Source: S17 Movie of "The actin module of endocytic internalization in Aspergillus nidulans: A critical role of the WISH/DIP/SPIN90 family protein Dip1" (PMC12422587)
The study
The authors use live fluorescence microscopy and genetics in Aspergillus nidulans, whose cells are long tubes called hyphae. They film F-actin at endocytic patches and test proteins that may act there by mutating their genes.

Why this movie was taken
It is part of the analysis of fimbrin, a protein that cross-links actin filaments and is encoded by fimA. Two hyphae are shown side by side: wild type on the left, and on the right fimA::Tn341, which carries a transposon insertion in fimA. Both express Lifeact-GFP, a reporter that binds F-actin. The display is greyscale with inverted contrast, so darker means more Lifeact-GFP signal; compact dark spots are actin patches. Each panel is a single middle plane over time, filmed at 5 frames per second (0.2 s apart). The printed clock, in seconds and milliseconds, runs from 00.000 to 55.400. No scale bar is visible, and the direction of the hyphal tips is not labelled.

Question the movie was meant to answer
How do F-actin patches behave over time in the fimA::Tn341 hypha compared with the wild type?

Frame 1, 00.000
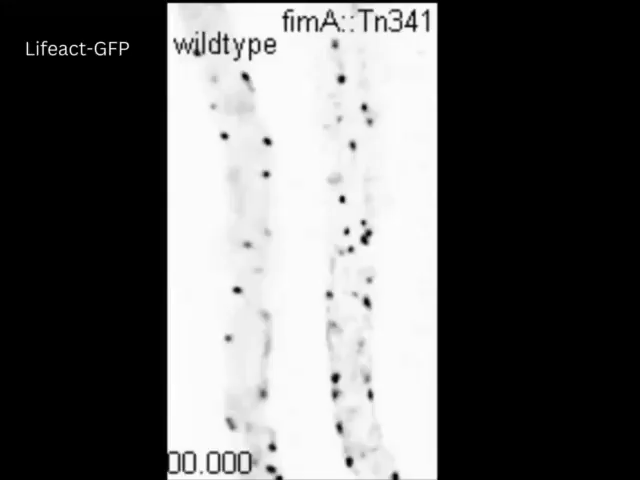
Both hyphae are caught in the middle of endocytosis, with F-actin gathered into compact patches, most of them along the lateral cortex, where the plasma membrane lies under the cell wall. In yeasts and other fungi, each patch is a short-lived machine: Arp2/3 nucleates branched filaments around a coated invagination, fimbrin cross-links them into a stiff network that can push the membrane inward against turgor, and the actin then disassembles as the vesicle leaves. Lifeact-GFP reports the filaments, not the membrane or fimbrin itself, so a patch's darkness reflects how much F-actin it holds.

The wild-type hypha carries well-separated patches of unequal intensity, probably because sites are at different stages of assembly and disassembly, although a patch partly outside the middle plane would also look faint. The fimA::Tn341 hypha still builds discrete cortical patches, so the insertion has not abolished actin assembly there. Its patches look more numerous and in places clustered, with weak elongated signal between them that might be cables or blurred actin; the wild type has some such signal too.

One frame cannot tell more frequent initiation from slower turnover. If cross-linking by fimbrin is needed for patches to mature, internalise or disassemble, the mutant's patches should persist longer or move abnormally in the coming seconds.

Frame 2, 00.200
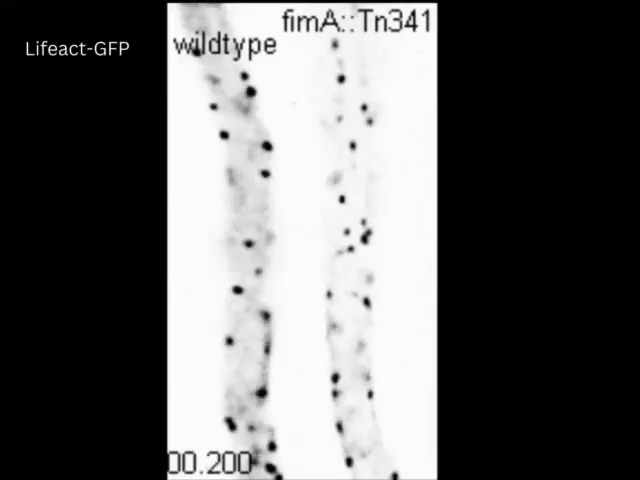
The fimA::Tn341 hypha holds its patches in place over this 0.2 s. Nearly every one, including the tight cluster on one flank, keeps its position and most of its Lifeact-GFP signal. That is expected whatever fimbrin does, because endocytic actin patches in fungi generally assemble and disassemble over many seconds.

The wild-type hypha darkens throughout, its cytoplasmic signal doubling while the mutant's stays level, which points to a change in exposure or display scaling rather than a burst of polymerisation. Next to one cortical patch, where there was only a faint tail, a second strong patch stands out by more than that general rise explains. De novo branching is unlikely to build so much F-actin in 0.2 s; however, this first wild-type step differs more than a normal 0.2 s step should, so neither the speed nor the arrival of that patch can be trusted.

Several wild-type patches that looked faint before are now distinct, so my earlier impression that the mutant has more patches is weaker. Lifetimes remain the useful comparison.

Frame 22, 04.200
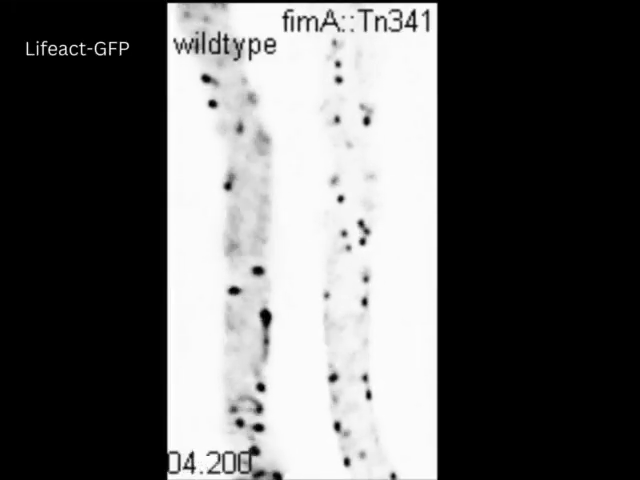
The wild-type hypha turns over its actin patches quickly. Over these 4 s, two strong patches on one flank and another in the interior lose their Lifeact-GFP signal within about 2 s, and an opposite-flank patch fades more gradually, while a new cortical patch appears and a faint one becomes strong. Loss fits actin disassembly after vesicle release, although departure from the middle plane would look the same. Along the cortex, an elongated F-actin thickening moves about its own length and merges with a strengthening patch, probably along a cable. Late in the interval, curved filaments appear across the cytoplasm.

The fimA::Tn341 hypha is not frozen: a few patches strengthen and others fade. Most, however, including the flank cluster, remain nearly in place. This first supports slower turnover and reduced motility, as expected if fimbrin cross-links are needed for inward movement and disassembly. Some wild-type patches also last throughout, so complete lifetimes are still needed.

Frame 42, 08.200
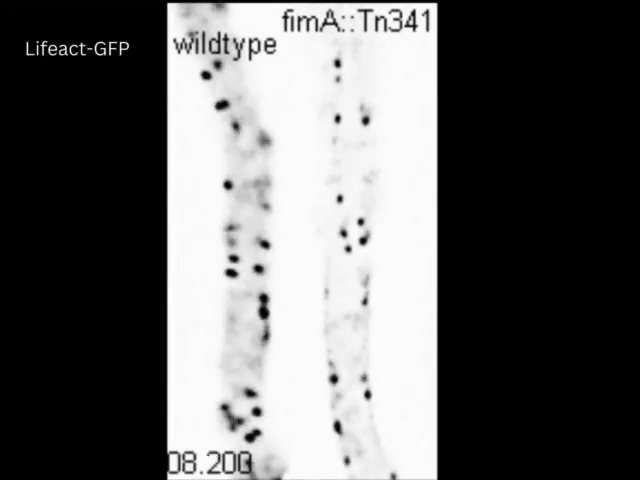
The wild-type hypha keeps starting and moving patches. Over these 4 s, new strong patches form on both flanks, and one flank patch slides along the cortex. Another shifts inward from the membrane while staying bright, as expected when actin accompanies an internalising vesicle. The thick cortical tail shortens as its head resolves into two patches, and the curved filaments redraw within a second, then condense into a branched cluster at the opposite flank. Filaments or cables may be delivering or joining patches, but the movie cannot separate this from new assembly.

The fimA::Tn341 hypha changes slowly and in place. Several weaker patches fade over seconds and one strong patch shrinks, while a faint flank focus matures and an inner cluster member gains F-actin, so assembly continues. In the cluster, one member of a close trio fades where it stands rather than fusing with its neighbour. Nothing clearly moves inward and many strong patches stay fixed, so the defect looks like reduced movement with slow turnover, not a block of assembly or disassembly, probably because uncross-linked networks push the membrane poorly.

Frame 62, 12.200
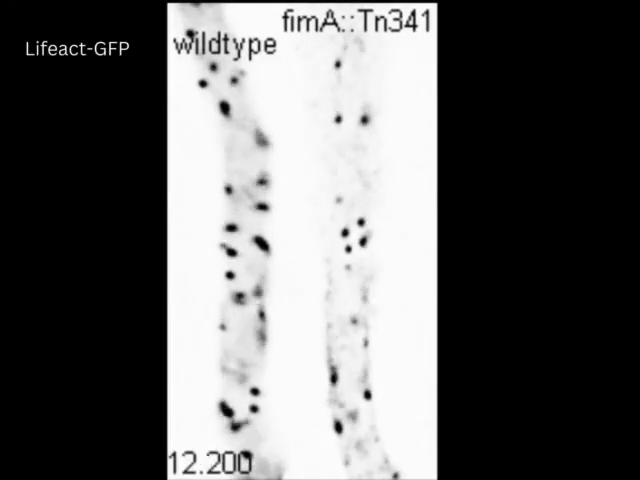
The wild-type hypha runs patches through whole cycles. One flank patch gathers Lifeact-GFP out of a haze, stays strong for about 3 s and fades back to haze within this 4 s, while an inner patch vanishes within about 1.4 s. Meanwhile, faint sites on the opposite flank mature into strong patches. The tight cortical pair separates, still joined by a thin F-actin strand, and both halves weaken. The branched cluster resolves into a strong cortical patch and a smaller remnant, and a neighbouring patch slides along the hypha. The strand fits patches pulled apart or travelling on a cable, though a sheared shared network is possible.

The fimA::Tn341 hypha keeps its four-patch cluster and most other strong patches fixed. Several patches fade where they stand, one over about 3 s, so disassembly does not require visible inward movement. Weak new foci appear and have not yet become strong, so new sites still start, though they may accumulate F-actin slowly or lie partly out of plane. The clearer defect remains long-lived, immobile patches, probably stalled before internalisation.

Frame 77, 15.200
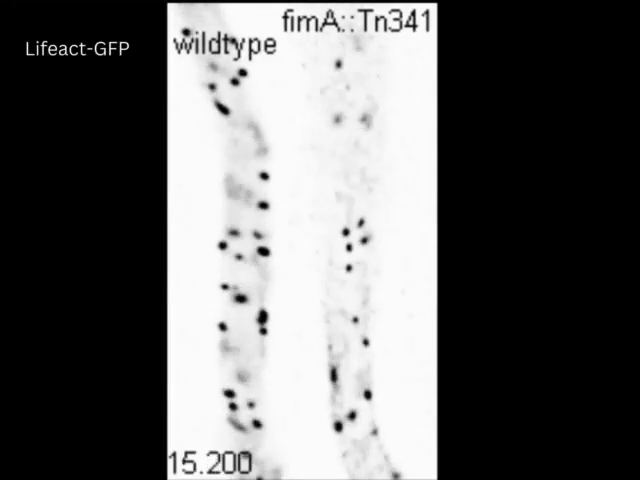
The fimA::Tn341 hypha shows that it can build patches: at least four faint sites, one just beside the cluster and others further along the hypha, gain Lifeact-GFP over about 2-3 s and become compact, almost without moving. Weak new foci there are therefore slow to mature rather than stuck. Two patches facing each other across the hypha dim within about a second of one another, near 14.0-14.4, and keep a weak residue; that could be disassembly in place, but so close a coincidence may also reflect a local focus change. Two long-lived cluster members start to weaken. The insertion does not block branched assembly; reduced patch motility is now the clearest defect, with persistence varying between sites.

The wild-type hypha assembles patches but also rearranges them. A cortical haze condenses into two strong patches within about 1-2 s, two elongated patches on opposite flanks split into separating foci, and a lateral patch appears to move toward a diffuse inner one as that strengthens. Fimbrin cross-links probably let the network move as a coherent unit, although drift through the focal plane could mimic some of these changes.

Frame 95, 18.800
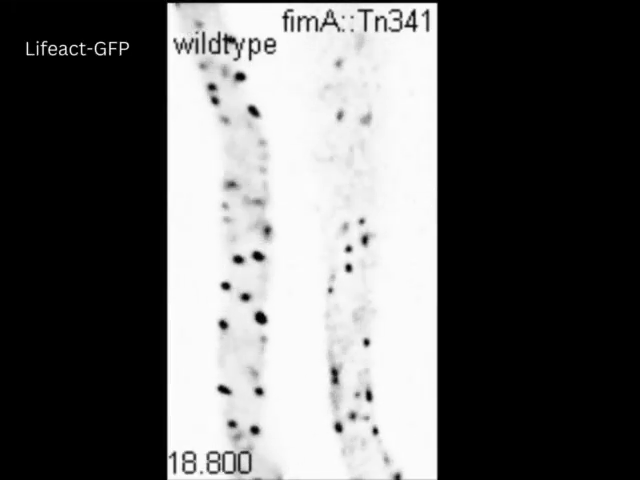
The wild-type hypha now gives its clearest inward movement. A lateral patch holds at the cortex until about 17.0, then crosses toward mid-hypha by 18.2 with most of its Lifeact-GFP signal, as expected if an F-actin-coated vesicle has pinched off. A faint strand briefly links it to an opposite-flank patch, so a cable may guide it. Elsewhere, a new cortical patch assembles over about 2 s, another condenses near a faint inner focus in under 1 s, and two neighbours on one flank fade in turn. One large cortical patch persists.

The fimA::Tn341 hypha again turns patches over with little movement. One fades over about 2-3 s without moving inward, and a small flank focus appears and stays put. A member of the persistent cluster, strong since the movie began, falls to haze between about 18.0 and 18.8 while shifting only a short way along the hypha; another strengthens. Loss within a second after some 18 s of residence suggests that, at this site, the start of disassembly is delayed rather than its rate slowed, though focal drift could contribute.

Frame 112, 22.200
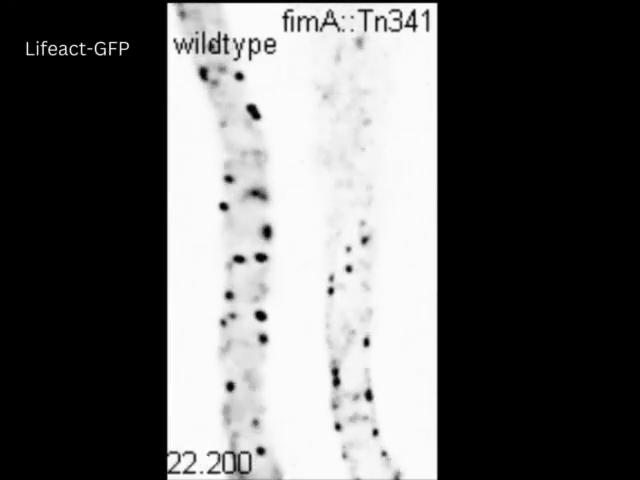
The wild-type hypha completes the later part of the endocytic cycle. A mid-hypha patch, perhaps one that had moved inward, shifts slightly as it loses Lifeact-GFP over about 3 s and ends as haze, as expected if actin is stripped from a released vesicle, though drift out of focus could add to this. Meanwhile, a faint site beside the large persistent patch assembles in place over about 2-3 s, and another on the opposite flank takes about 1 s. A lateral patch moves a short way inward while staying strong, and two neighbouring patches merge while sliding along the cortex.

The fimA::Tn341 hypha assembles a flank pair over about 2 s with no inward movement. The persistent cluster is now declining: its outermost member fades to haze and two others shrink gradually, all in place. This weakens my suggestion of delayed onset followed by rapid loss; disassembly can also be slow. Actin still turns over, but apparently without the movement expected of productive internalisation.

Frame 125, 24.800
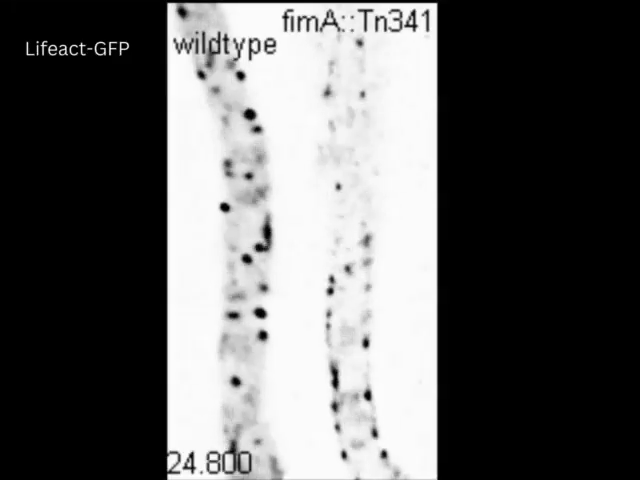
The wild-type hypha keeps its actin patches mobile. Two patches slide in different directions: one moves along the cortex to touch a second large cortical patch, not the one followed so far, whose F-actin has stretched into a tail; the other shifts further inward at nearly constant strength. A flank patch loses its Lifeact-GFP signal by 23.6 as an inner focus appears, then compacts by 24.0; this could be internalisation, or separate disassembly and assembly. Two close neighbours separate by 24.0, so they probably only overlapped or stayed loosely joined.

The fimA::Tn341 hypha assembles foci in its previously quiet stretch, and flank foci strengthen elsewhere, all without clear inward movement. The cluster continues to decline: one inner member disappears, and its strongest member, present since the start, softens into an elongated smear while a later member weakens. On the opposite flank a separate group thickens into a bar, with a neighbouring site gaining F-actin beside it. Old sites therefore dismantle slowly while others are built, so the hypha is not simply shutting down.

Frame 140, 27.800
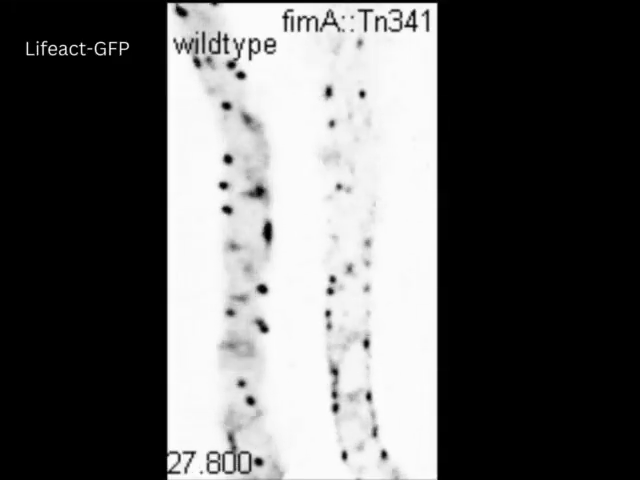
The wild-type hypha clears strong patches quickly while building others. The patch that had slid up to the stretched large patch moves away and fades to haze by 26.8, and the inner patch beside it goes by 25.8, although those two may briefly have merged. Another strong flank patch slides along the cortex, then spreads into weak streaks after 27.2, as expected if its F-actin is coming apart, though focal drift could contribute. On the opposite flank, a faint site becomes a strong patch within 0.4 s, fast enough to suggest arrival in the focal plane as well as assembly. Two cortical neighbours draw together until they touch, and a haze condenses over about 2 s.

The fimA::Tn341 hypha gains F-actin at three cortical sites over 1-3 s, all in place, while a flank focus fades without moving and the original cluster dims further. The opposite-flank group gives the mutant's clearest movement so far: as its bar resolves into a row of foci, one slides along the cortex by about a quarter of the hypha's width between 26 and 27.8, shrinking as it goes. The mutant's patches are therefore not wholly immobile, but this motion is lateral, not inward.

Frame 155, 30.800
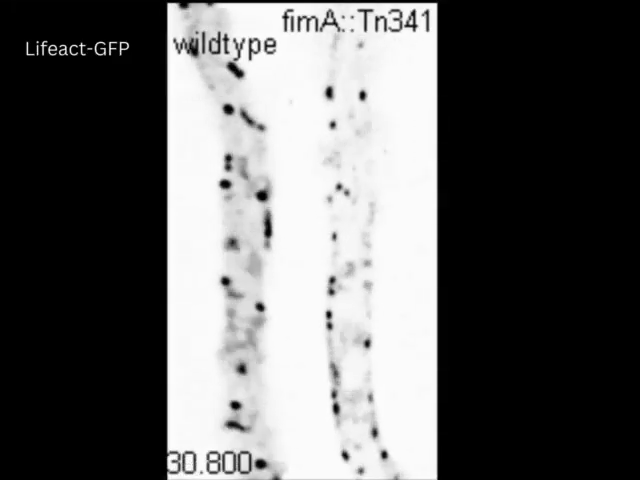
The wild-type hypha shows that inward movement can reverse. A flank patch moves toward mid-hypha between 27.8 and 29.8 while keeping its F-actin, meets a faint strand from the opposite flank, then appears to return toward its own flank by 30.8. A cable may carry or tether it, so inward displacement alone, including what I described earlier, is weaker evidence of vesicle release. The two touching neighbours become one patch by 28.4, which then shrinks and is lost as the returning patch approaches. On the opposite flank, a site near the strand's end becomes a strong patch within about 0.6 s, and another fades by 29.2. The stretched large patch thins along the cortex, probably as its network loosens. A streak elsewhere sharpens into a curved filament.

The fimA::Tn341 hypha keeps its two close flank pairs fixed. The last compact members of the opening cluster are gone or reduced to haze, the longest-lived after about 28 s with little displacement. Part of the other flank group blurs and a strong patch opposite it weakens, while small foci strengthen elsewhere, all in place. Reduced motility and long residence now go together.

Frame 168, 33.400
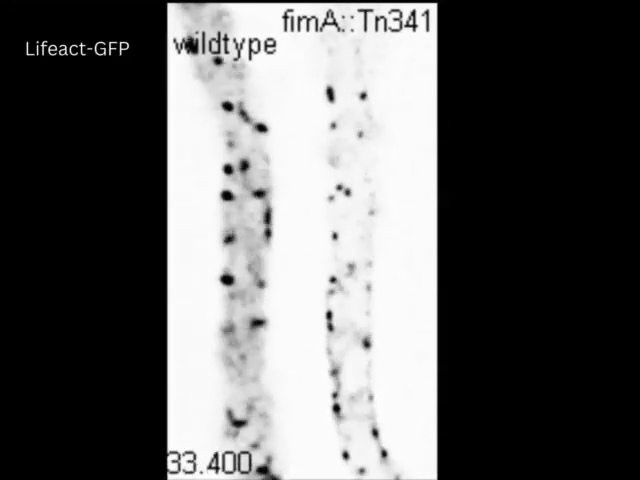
The wild-type hypha again combines sliding, disassembly and new assembly. One flank patch slides along the cortex at nearly constant strength until 32.0, then loses most of its Lifeact-GFP signal by 32.6, as if a moving patch switched abruptly into disassembly, though it may have left focus. A neighbouring haze then condenses over about 1.5 s, and an opposite-flank site becomes compact by 33.0, then starts to weaken. F-actin also builds into a strong patch at the cortical end of a short filament, which could be a cable anchored at an endocytic site. Another patch moves up to a curved filament and becomes part of a hook-shaped structure by 33.4. The large persistent patch breaks into foci, supporting loosening of its network.

The fimA::Tn341 hypha barely rearranges. One member of a flank pair fades in place by about 32.0, its partner remains, and a small focus appears elsewhere. Neighbouring sites can therefore disassemble independently, still without visible inward movement.

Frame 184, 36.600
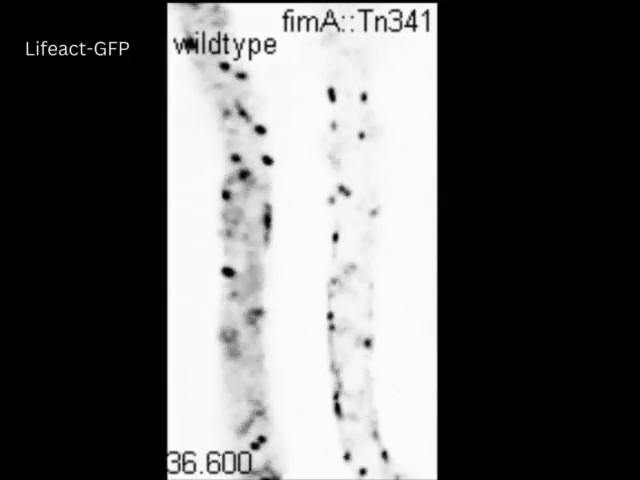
The wild-type hypha keeps turning over actin while its patches stay mobile. One flank patch fades to haze by 35.0, and a second, near the cortical filament, holds its Lifeact-GFP signal until about 35.0 and then loses most of it by 36.6, while a new patch matures on the opposite flank within about 1.5 s. An inner patch and a flank neighbour touch at 34.4, separate, then form a short bar at 36.0 that resolves into two displaced foci, so contact need not mean fusion. The hook straightens into an arc by 34.0, shortens to a faint streak by 35.0 and then strengthens again as a slanting filament by 36.2, so this F-actin is remodelled rather than lost; two strong patches form nearby by 35.6. The stretched patch's foci rejoin into one elongated thickening, which weakens my reading that its network was breaking up.

The fimA::Tn341 hypha still changes mainly in place. Two flank patches fade gradually over about 2-3 s and several small foci strengthen, with only slight closing of neighbours and no clear inward movement.

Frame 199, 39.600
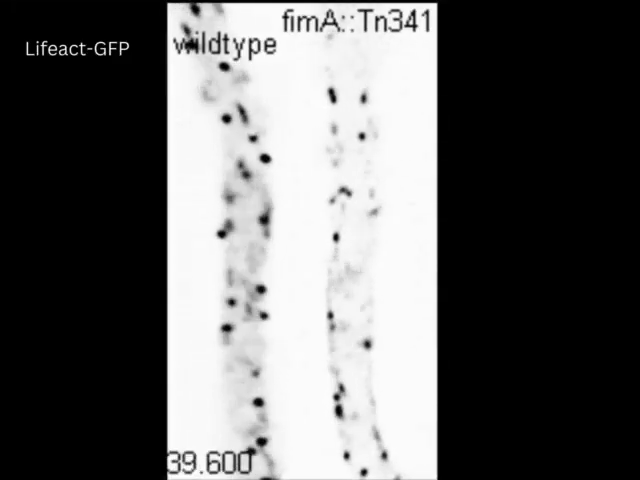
The wild-type hypha shows patch motion and disassembly overlapping. A strong flank patch stretches inward by 37.6, and a faint strand runs from it to a focus near the opposite flank. It then moves along the hypha while shrinking to a weak patch by 39.6, as the focus becomes a strong patch. The strand could be a cable guiding or linking sites, but the opposite patch may simply have assembled independently. Ring-like haze on one flank condenses into a patch over about 1.5 s, and another flank site becomes compact within about 0.4 s, perhaps partly by entering focus. The slanting filament gains a strong patch at its cortical end by 37.0, then shortens and weakens, leaving a faint streak still visible at 39.0, so its F-actin may have been gathered into the patch or slowly disassembled. The persistent thickening compacts into a shorter, tailed patch.

The fimA::Tn341 hypha keeps most strong patches fixed. One member of a flank pair weakens and a small focus strengthens beside the strong flank group, both in place, so local turnover continues without clear inward movement.

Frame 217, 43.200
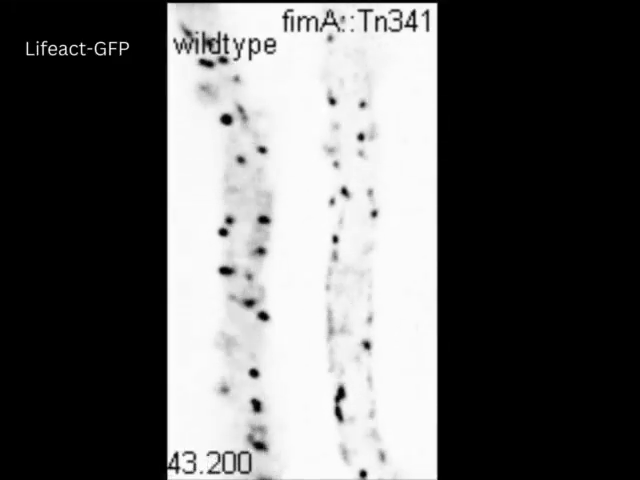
The wild-type hypha assembles patches out of diffuse F-actin and soon moves or dismantles them. Two weak inner foci become one strong patch by 40.2, which holds until about 41.4, then shrinks and shifts along mid-hypha by 43.2. A flank haze condenses into a strong patch over about 1.2 s. The tail of the large persistent patch also condenses at its far end into a second patch, so its loosened network may supply filaments or simply adjoin a new site. One flank patch slides along the cortex from 40.2, then weakens as it shifts inward by 41.4. A strong mid-hypha patch appears nearby at 42.0, but their continuity is uncertain.

The fimA::Tn341 hypha rearranges less. Its flank group, at a different site from the opening cluster, grows: the upper foci reach full strength by about 40 beside a lower patch that has stayed strong since about 25 s. New F-actin is thus added next to a patch that has neither moved away nor been dismantled. A bent array contracts into a compact patch by 42.0, and an opposite-flank focus matures. Meanwhile the remaining member of a flank pair fades in place over about 2-3 s, so long-lived sites do eventually disassemble, still without clear inward movement.

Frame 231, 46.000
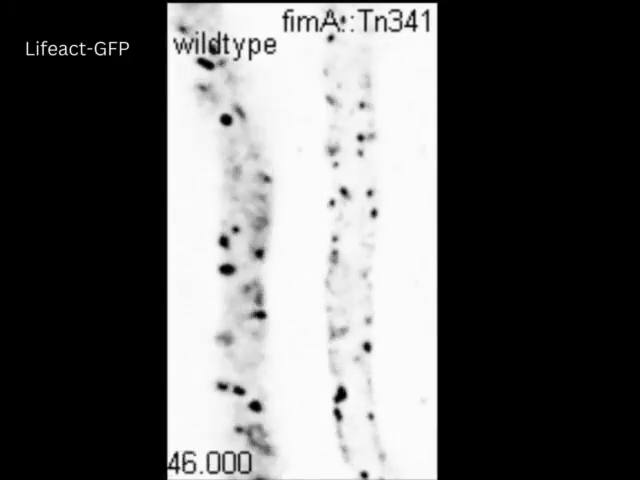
The wild-type hypha shows another crossing with little loss of F-actin. A strong flank patch, in place for about 5 s, holds until about 44.2, edges inward, then moves faster after 45.0 and comes close to the opposite flank by 46.0. A faint site there becomes compact in the last 0.4 s. Released vesicles could be carried along a cable, but no strand is visible, and the two patches remain separate. Near mid-hypha, a haze condenses into a strong patch by 44.2, which drifts toward a flank neighbour and is gone by 45.6, leaving ring-like haze: rapid disassembly, partial merging or loss of focus. Three other patches fade within about 2 s, one shifting slightly inward. One strong patch has now stayed fixed for about 7 s; a stationary phase of that length is usual in this hypha, so immobility alone does not mark the mutant.

The fimA::Tn341 hypha keeps its flank group fixed, though the lower member shrinks slightly. A flank patch weakens as an adjacent site briefly strengthens, another fades to haze, and several small foci gain Lifeact-GFP, all in place. Actin turnover therefore remains uncoupled from visible inward movement.

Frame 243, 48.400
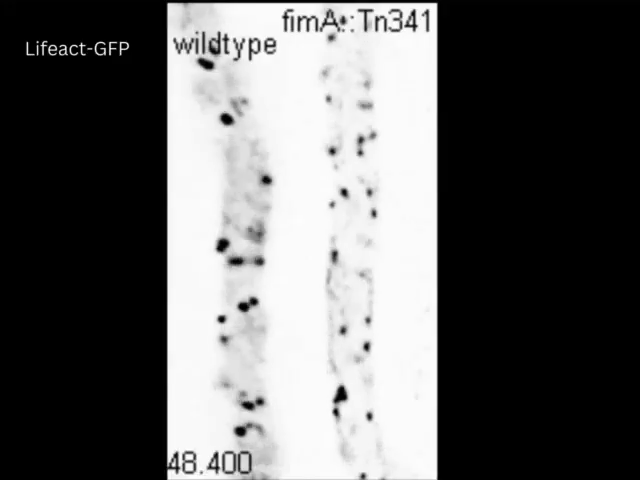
The wild-type hypha brings its endocytic patches together without necessarily fusing them. A mid-hypha haze condenses by 46.8 as a flank patch moves up to it; the two touch at 47.2, then turn and resolve into two foci by 48.0. A strong patch on the opposite flank stays at the cortex until about 47.6, then moves inward, and by 48.4 a faint strand links it to a patch across the hypha. That is consistent with a cable guiding a released vesicle, or tethering it. In a row of three patches, the outermost fades by about 47.6, while the middle one, the patch that had just crossed the hypha, reverses away from it and joins the third. A ring-like haze clears to a curved filament as a patch at its end strengthens, so F-actin may be gathered in there.

The fimA::Tn341 hypha condenses a bent haze into a compact focus by 48.0, strengthens a flank site and loses one small focus. The lower member of its flank group keeps shrinking. All this happens essentially in place, so reduced motility remains the clearest defect.

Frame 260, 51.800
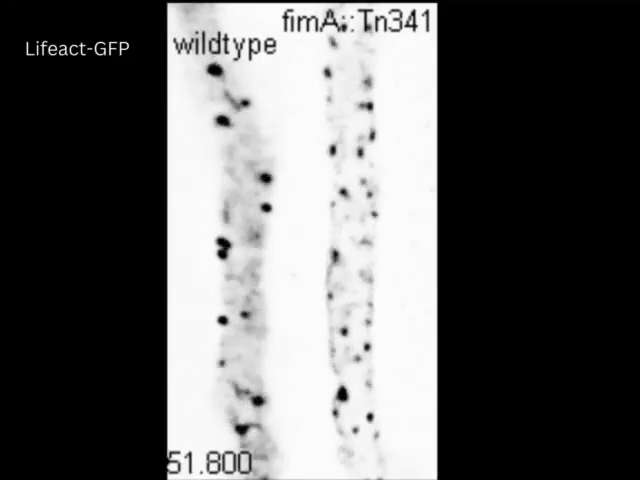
The wild-type hypha lets the patch that had just moved inward lose its F-actin abruptly: within 0.6 s it falls to haze, and its strand and opposite partner are no longer distinct. That fits stripping of actin from a released vesicle better than lasting tethering, although focal drift remains possible. Nearby haze condenses into a strong flank patch by 49.6, which fades by 51.8, so assembly and loss together take about 3 s. The mid-hypha pair also disperses by 50.6. Meanwhile, a new flank patch assembles in place over about 1 s and holds. In the former row of three, one patch dwindles to filamentous signal as its neighbour strengthens, perhaps through transferred filaments or simply independent turnover.

The fimA::Tn341 hypha keeps its flank group fixed. Several flank foci strengthen or compact, one member of a close group fades, and small foci appear, all in place. Assembly thus continues without the inward movement followed by rapid loss seen in wild type.

